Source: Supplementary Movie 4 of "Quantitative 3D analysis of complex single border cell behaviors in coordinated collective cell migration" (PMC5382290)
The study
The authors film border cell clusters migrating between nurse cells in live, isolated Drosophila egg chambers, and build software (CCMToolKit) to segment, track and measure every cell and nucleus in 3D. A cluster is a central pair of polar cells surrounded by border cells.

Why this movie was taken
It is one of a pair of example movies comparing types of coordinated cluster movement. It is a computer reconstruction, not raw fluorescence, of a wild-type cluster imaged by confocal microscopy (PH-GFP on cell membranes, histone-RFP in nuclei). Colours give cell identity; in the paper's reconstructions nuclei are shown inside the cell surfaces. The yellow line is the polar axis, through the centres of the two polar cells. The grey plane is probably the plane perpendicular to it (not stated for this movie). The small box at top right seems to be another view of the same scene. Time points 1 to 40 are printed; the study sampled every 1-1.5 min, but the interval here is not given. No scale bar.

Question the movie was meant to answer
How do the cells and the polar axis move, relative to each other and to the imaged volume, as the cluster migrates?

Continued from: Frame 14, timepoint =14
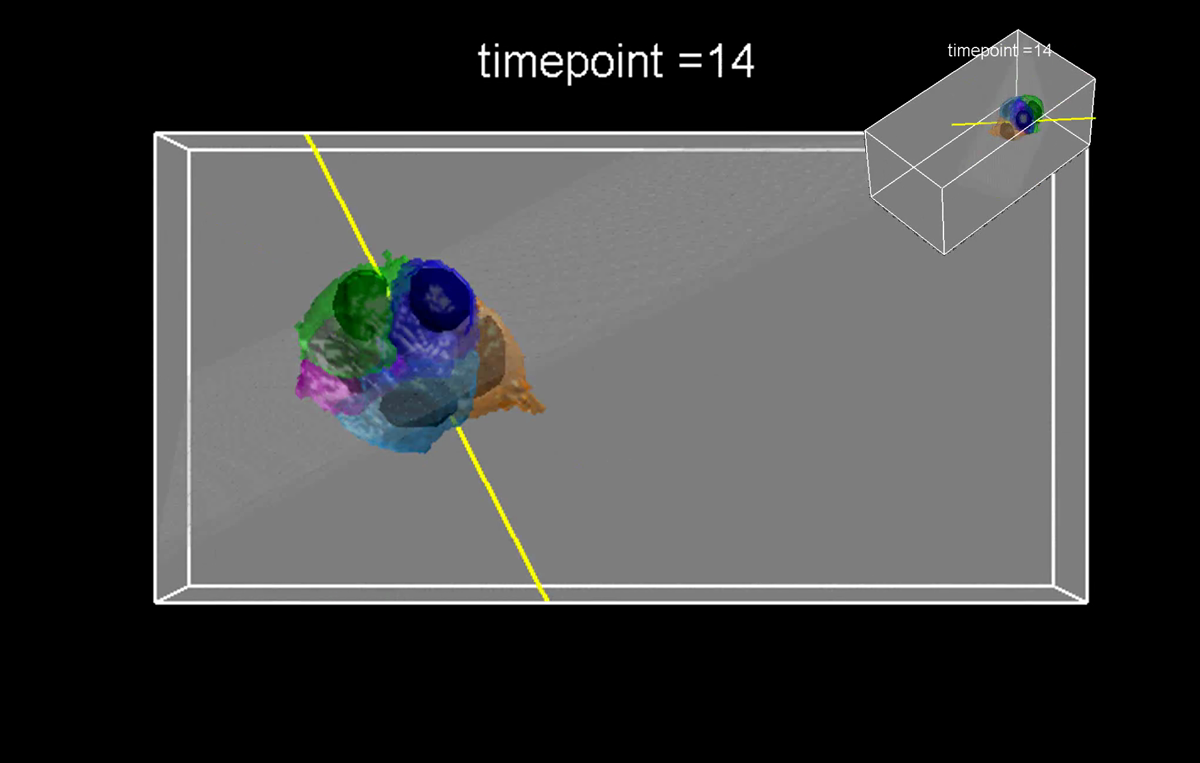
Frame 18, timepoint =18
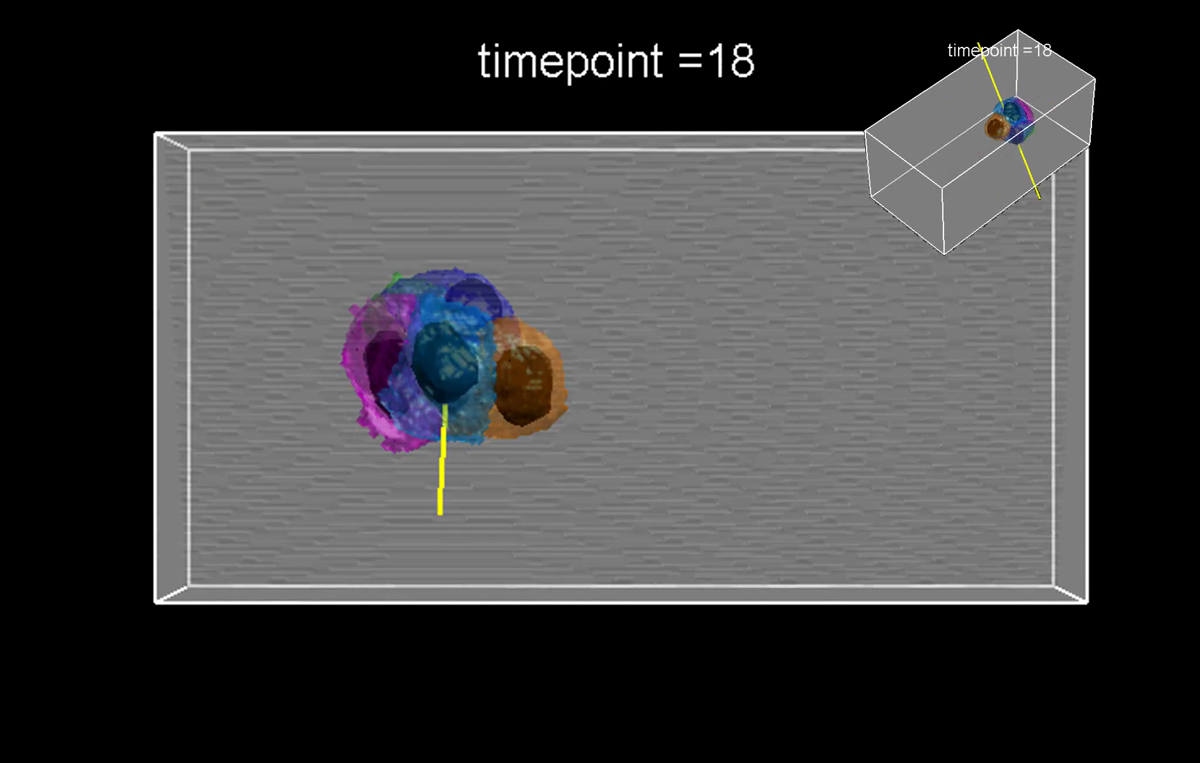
The cluster now makes its first clear forward progress of the movie, about a fifth of its own width, while it keeps rolling. The front cell's pointed extension is longest at timepoint 15, then shortens to a blunt edge as its nucleus and the cell bodies move up and the rear margin follows. This sequence fits a protrusion that gripped nurse cells and pulled before shortening, probably through actomyosin contraction, though rolling may hide some of it. The rear cell's advancing margin implies that its grip there has yielded or slid.

The front and rear cells stay near the ends of the roll axis while the others circulate: the former lowest cell passes over the top almost out of sight, and the underside cell comes round to face us. The polar axis turns the same way, its lower end swinging toward us, with the largest apparent step at timepoint 18 while the jacket moves little. Coupling therefore holds overall, with the core perhaps leading at the end. Rolling and advance can evidently coexist.

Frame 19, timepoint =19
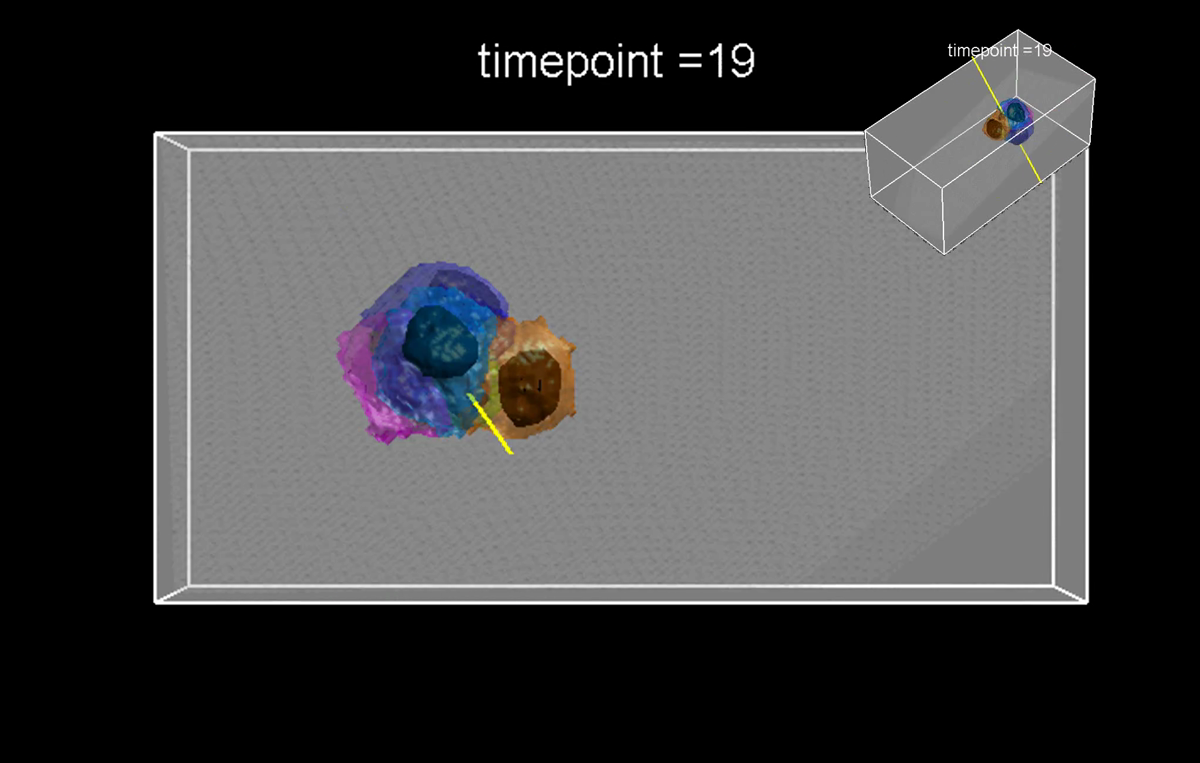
The cluster keeps rolling about its long route, and the polar pair turns with it. The facing nucleus rises by about a tenth of the group's width and the upper cell sinks further behind it, continuing the earlier roll. The polar axis foreshortens and the plane spreads broadly, so its near end has swung further toward us, as that roll predicts. That end also appears to swing 35 to 40 degrees toward the front, but the axis is so strongly foreshortened that its real turn is only about 20 degrees, similar to the roll of the nearby cells. A small frontward tilt of the core within its jacket remains possible, since the facing nucleus shifts slightly rearward.

The front cell moves slightly ahead and the rear margin slightly back, so the group stretches without clear net travel. A sliver of another cell, possibly polar, is exposed between the front and facing cells, suggesting that their overlap has loosened while the group stays joined. The front cell's small spikes could be early protrusions or merely roughness of the segmented surface.

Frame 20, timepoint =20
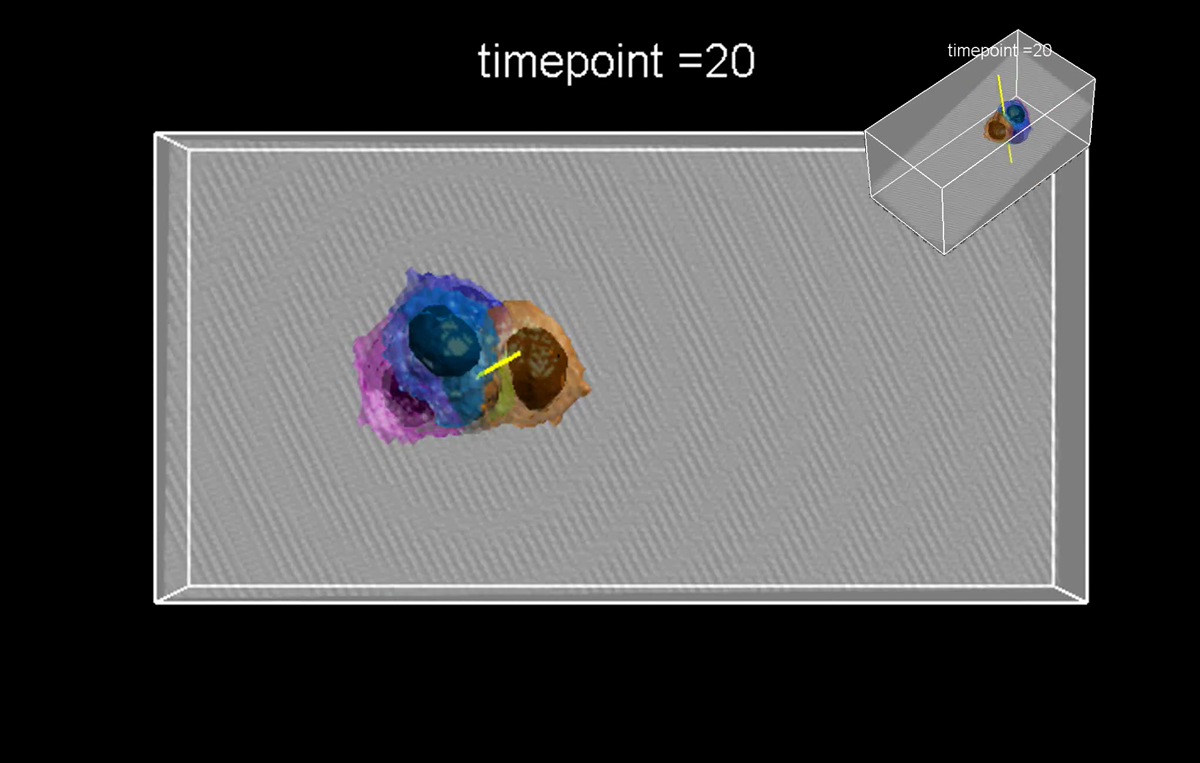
The cluster edges forward while its polar pair keeps rolling. The near end of the polar axis rises from pointing down and frontward to up and frontward, the direction of the earlier roll. The apparent swing is about 80 degrees, but the short line and broad plane place the axis near the line of sight, and its real turn is about 25 degrees. The front cell's nucleus rises too, by a somewhat smaller angle, while the facing nucleus barely moves. The core may therefore lead slightly here, but the near end of the axis still emerges at the boundary between the front and facing cells, so any slip is small.

The front margin and the rear margin both shift frontward by a small fraction of the cluster's width, so the stretch at timepoint 19 probably became a small step ahead as the rear cell slid or loosened its grip. The front cell's upper spikes are gone and a short point remains low on its front edge, perhaps a new protrusion. The sliver between front and facing cells widens beside the axis, strengthening its identification as a polar cell.

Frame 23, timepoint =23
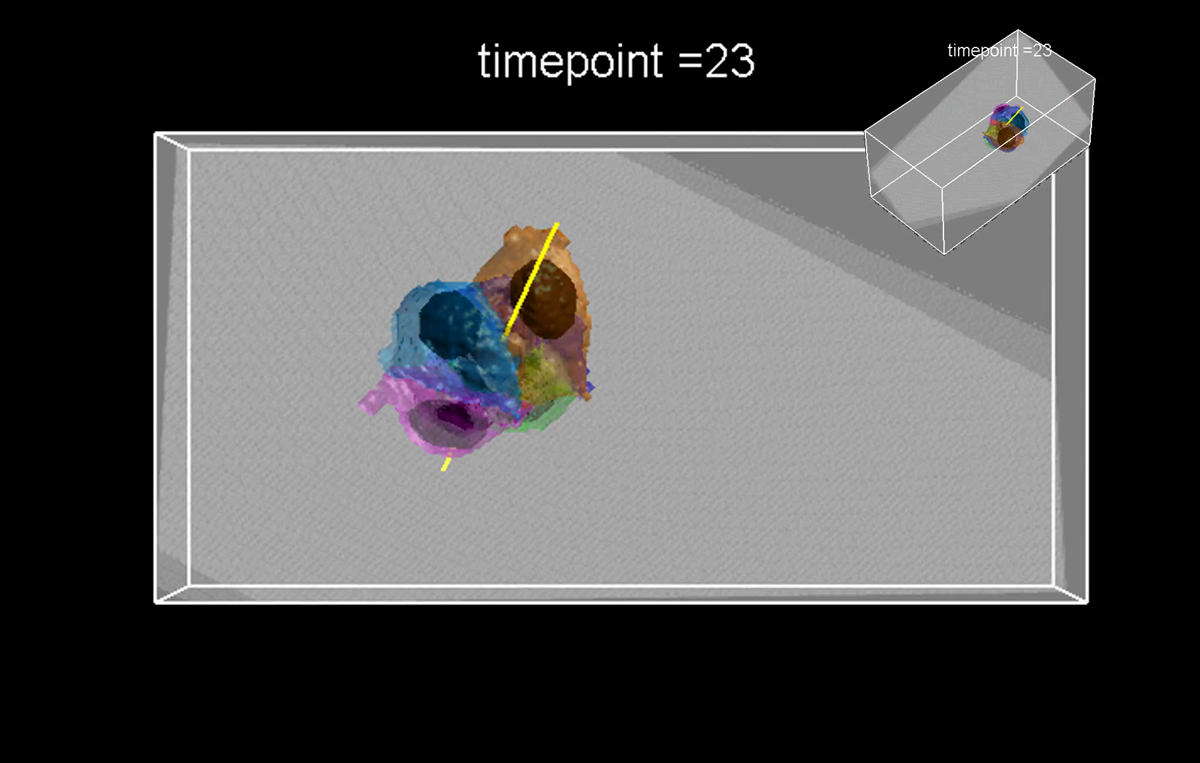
The cluster changes its mode of turning: instead of rolling about its long route, it tumbles across it, so the front cell is losing its lead position. That cell first extends its low front point further by timepoint 21. By timepoint 22 the point is gone, and the cell has swung up and the rear cell down and frontward, while the facing nucleus, near the pivot, barely moves. A failed front grip with uneven traction elsewhere probably allowed this tumble.

The border cells turn mostly by timepoint 22. The polar axis then lies almost along the line of sight, close to the pivot of this tumble, so it could hardly register the turn. Its steep apparent swing at timepoint 23 is a real turn of about 30 degrees. This delay therefore does not show that the core follows its jacket.

The rear draws in at first but then puts out a new knob, and the front margin ends near where it began. The body of the group nevertheless moves frontward by about an eighth of its width. A hidden cell emerges at the lower front. The suspected polar cell is now broadly exposed, away from the visible near end of the axis, making that identification less certain than I suggested.

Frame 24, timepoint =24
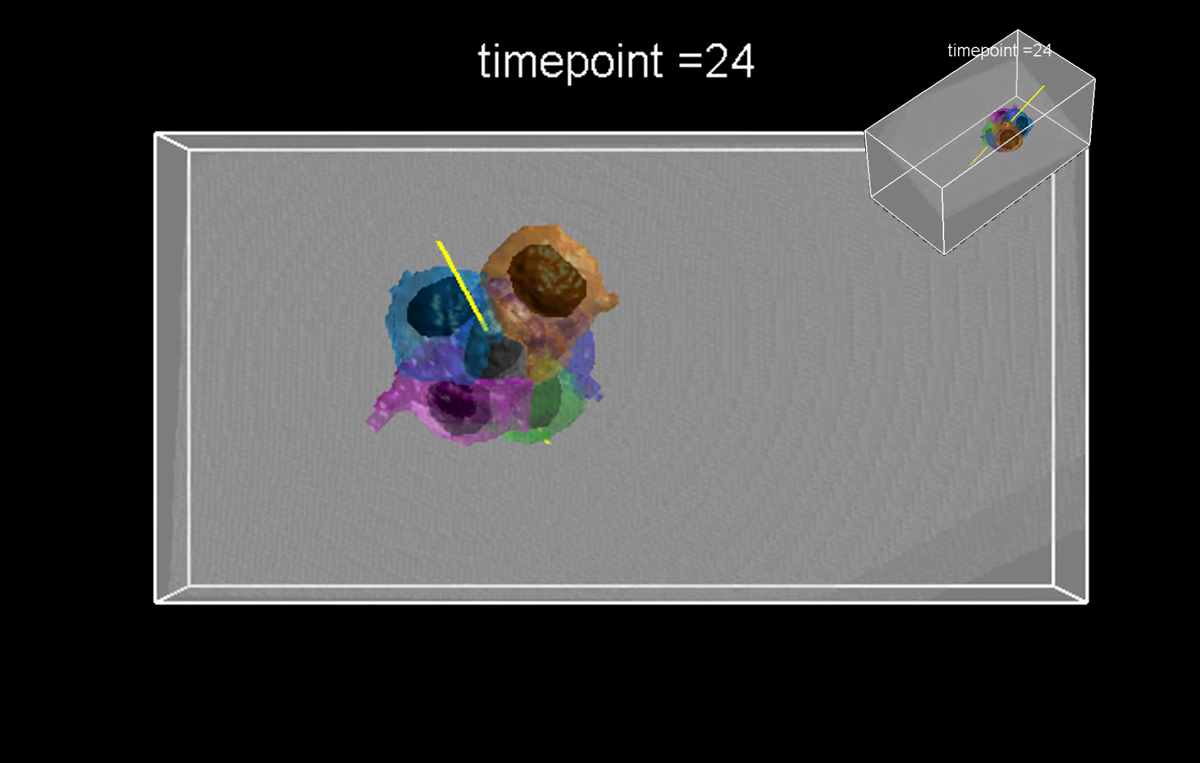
The polar pair turns by about 30 degrees while its border cells shift less. The near, upper end of the polar axis swings about 55 degrees in this view, from leaning frontward to leaning rearward. The plane fills almost the whole volume, so the axis lies near the line of sight and its true turn is smaller. The rear cell's nucleus shifts slightly frontward and up, and the front cell's also rises slightly, so the jacket turns weakly in the same sense and the core may be slipping a little ahead.

The larger change in the jacket is loosening. The facing cell draws back its lower margin and the front cell rounds up, probably by actomyosin contraction. Between them a cell with its own nucleus is uncovered where the axis enters the cluster, so it is probably one of the polar cells. The cell I suspected earlier, now largely covered, is a good candidate for its partner, because the five large cells around them are all accounted for as border cells.

The front cell puts out a small new knob frontward, possibly a fresh protrusion, while the rear cell's knob lengthens. The group edges forward at most slightly, perhaps still held there.

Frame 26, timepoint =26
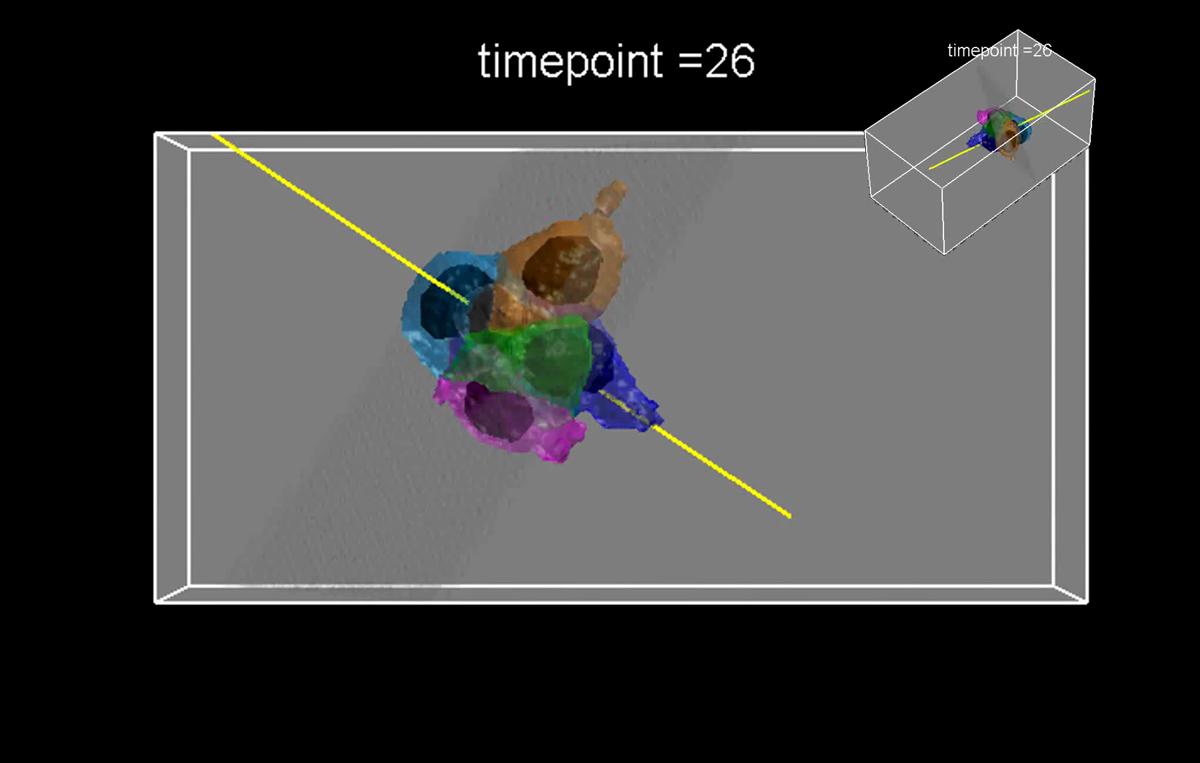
The cluster edges forward as its rear grip gives way and a new cell takes the most advanced position. The rear cell keeps its long knob through timepoint 25 but has lost it by timepoint 26, when its nucleus has shifted frontward and small knobs appear on its opposite side. The other visible nuclei shift frontward less, so the rear cell probably recoiled as its adhesion yielded.

At the lower front, a mostly hidden cell extends a broad wedge beyond the group, probably a Rac-driven protrusion. The former front cell makes two projections by timepoint 25 and keeps one, slender and aimed partly sideways, as if several cells were competing to lead.

The polar axis swings largely into view, mostly at timepoint 26, and now lies closer to the long route. Among the border cells, the lower-front cell slides up over its neighbours while the upper two barely turn: the core again outpaces its jacket. The axis still enters at the small central nucleus, supporting its polar identity.

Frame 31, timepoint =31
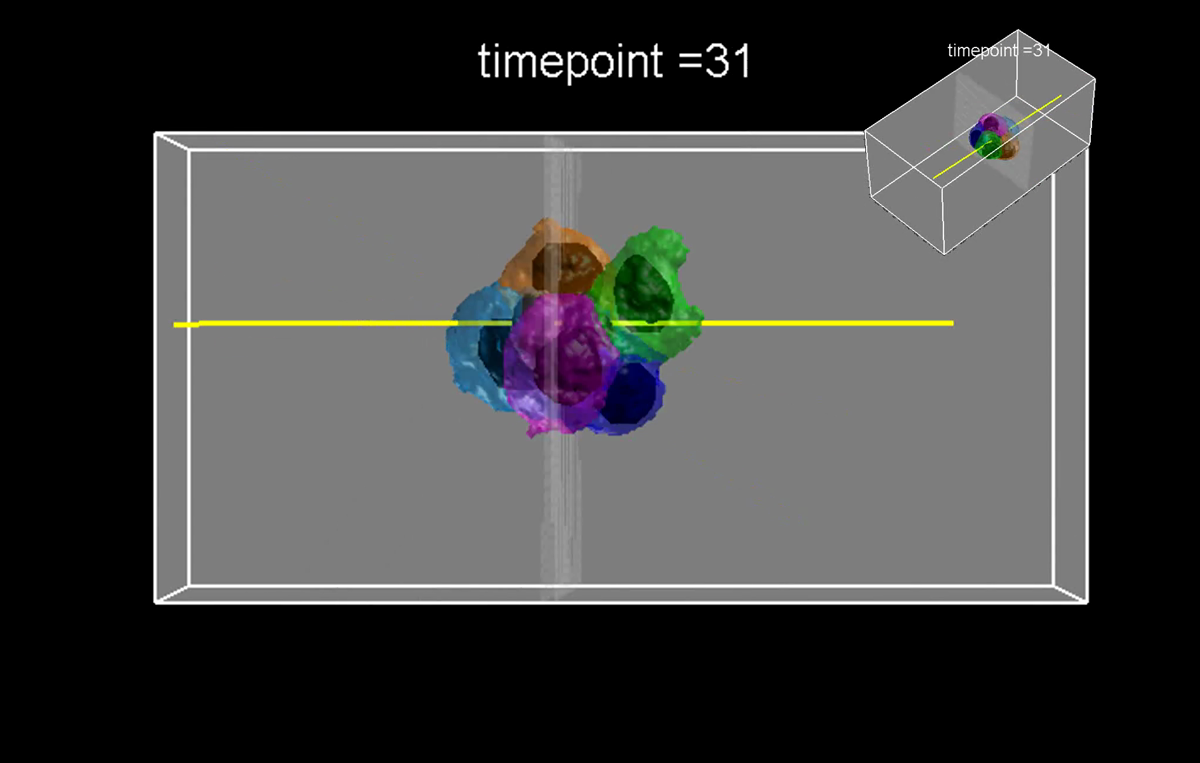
The cluster advances by about a fifth of its width as leadership passes between border cells. The lower-front cell's wedge lengthens until timepoint 28, then narrows and is gone by timepoint 31, while the cell bodies and rear margin creep frontward. It probably gripped nurse cells and pulled before retracting, although rolling may hide some of it. The former facing cell moves up and ahead, becoming the most advanced by timepoint 30 and spreading two blunt lobes. The upper cell's sideways projection branches at timepoint 27 and is lost by timepoint 29, so that bid to lead failed.

The border cells also roll: the two nearer cells rise, the lowest covering the core, while the lower-front and rearmost cells sink. The upper nucleus barely moves, so neighbours slide around it. As they part at timepoint 30, two small nuclei appear along the polar axis, just as expected for the polar pair.

The polar axis swings steadily, rather than in jumps, until it lies along the route. The falling rear cell and rising new leader match that swing, suggesting coupling. Further rolling about this axis would no longer tilt it, so an unchanging axis need not mean an unmoving jacket.

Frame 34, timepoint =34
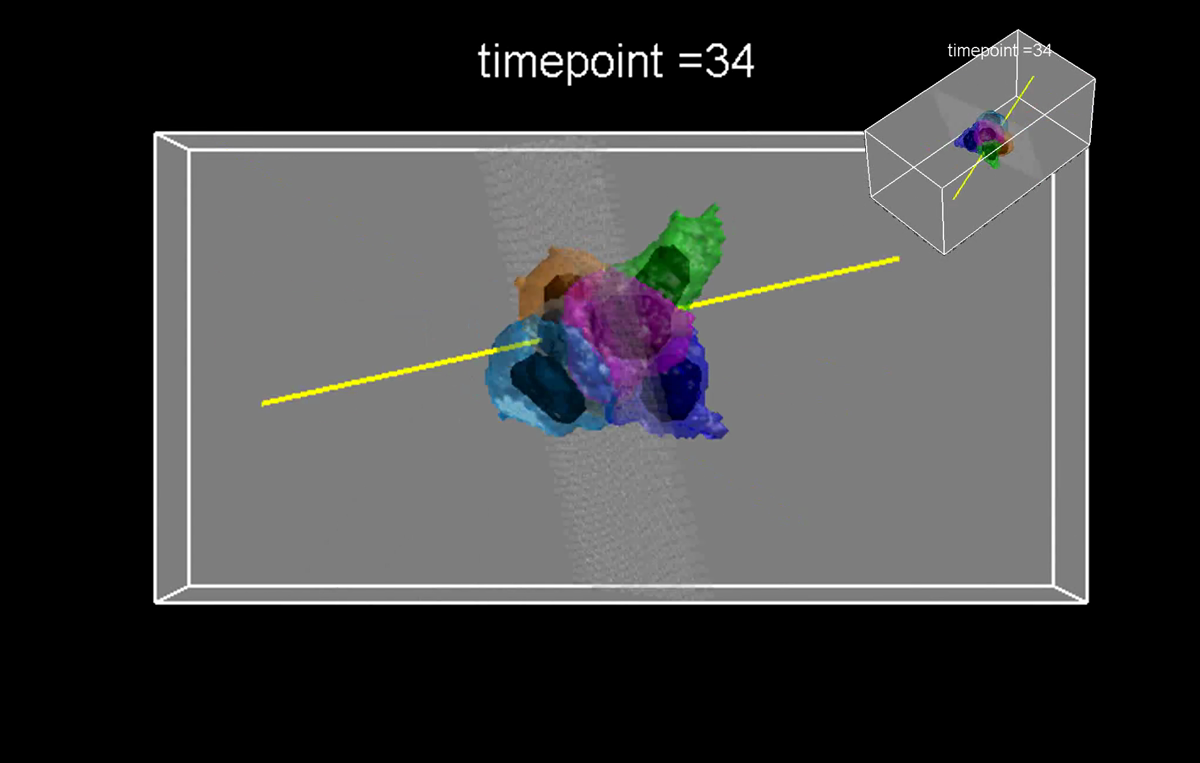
The cluster advances by roughly a sixth of its width, but with a forked front rather than one clear leader. The leading cell gives up its lower lobe, partly covered by the rising facing cell, and pours into a single long extension aimed ahead and sideways. This is longest at timepoint 33 and slightly shorter by 34, probably Rac-driven spreading followed by contraction. The lower-front cell, whose wedge had gone by timepoint 31, grows a new pointed protrusion by timepoint 34, so losing the lead does not end a cell's ability to protrude.

The rear margin and most nuclei move frontward steadily, while the upper cell's nucleus barely advances and its neighbours slide past it.

The polar axis tips slightly front-up, then front-down, then front-up by about 13 degrees, also gaining depth tilt. The border cells show no matching reversal, so the polar pair probably wobbles within its jacket, though error in locating its centres could contribute.

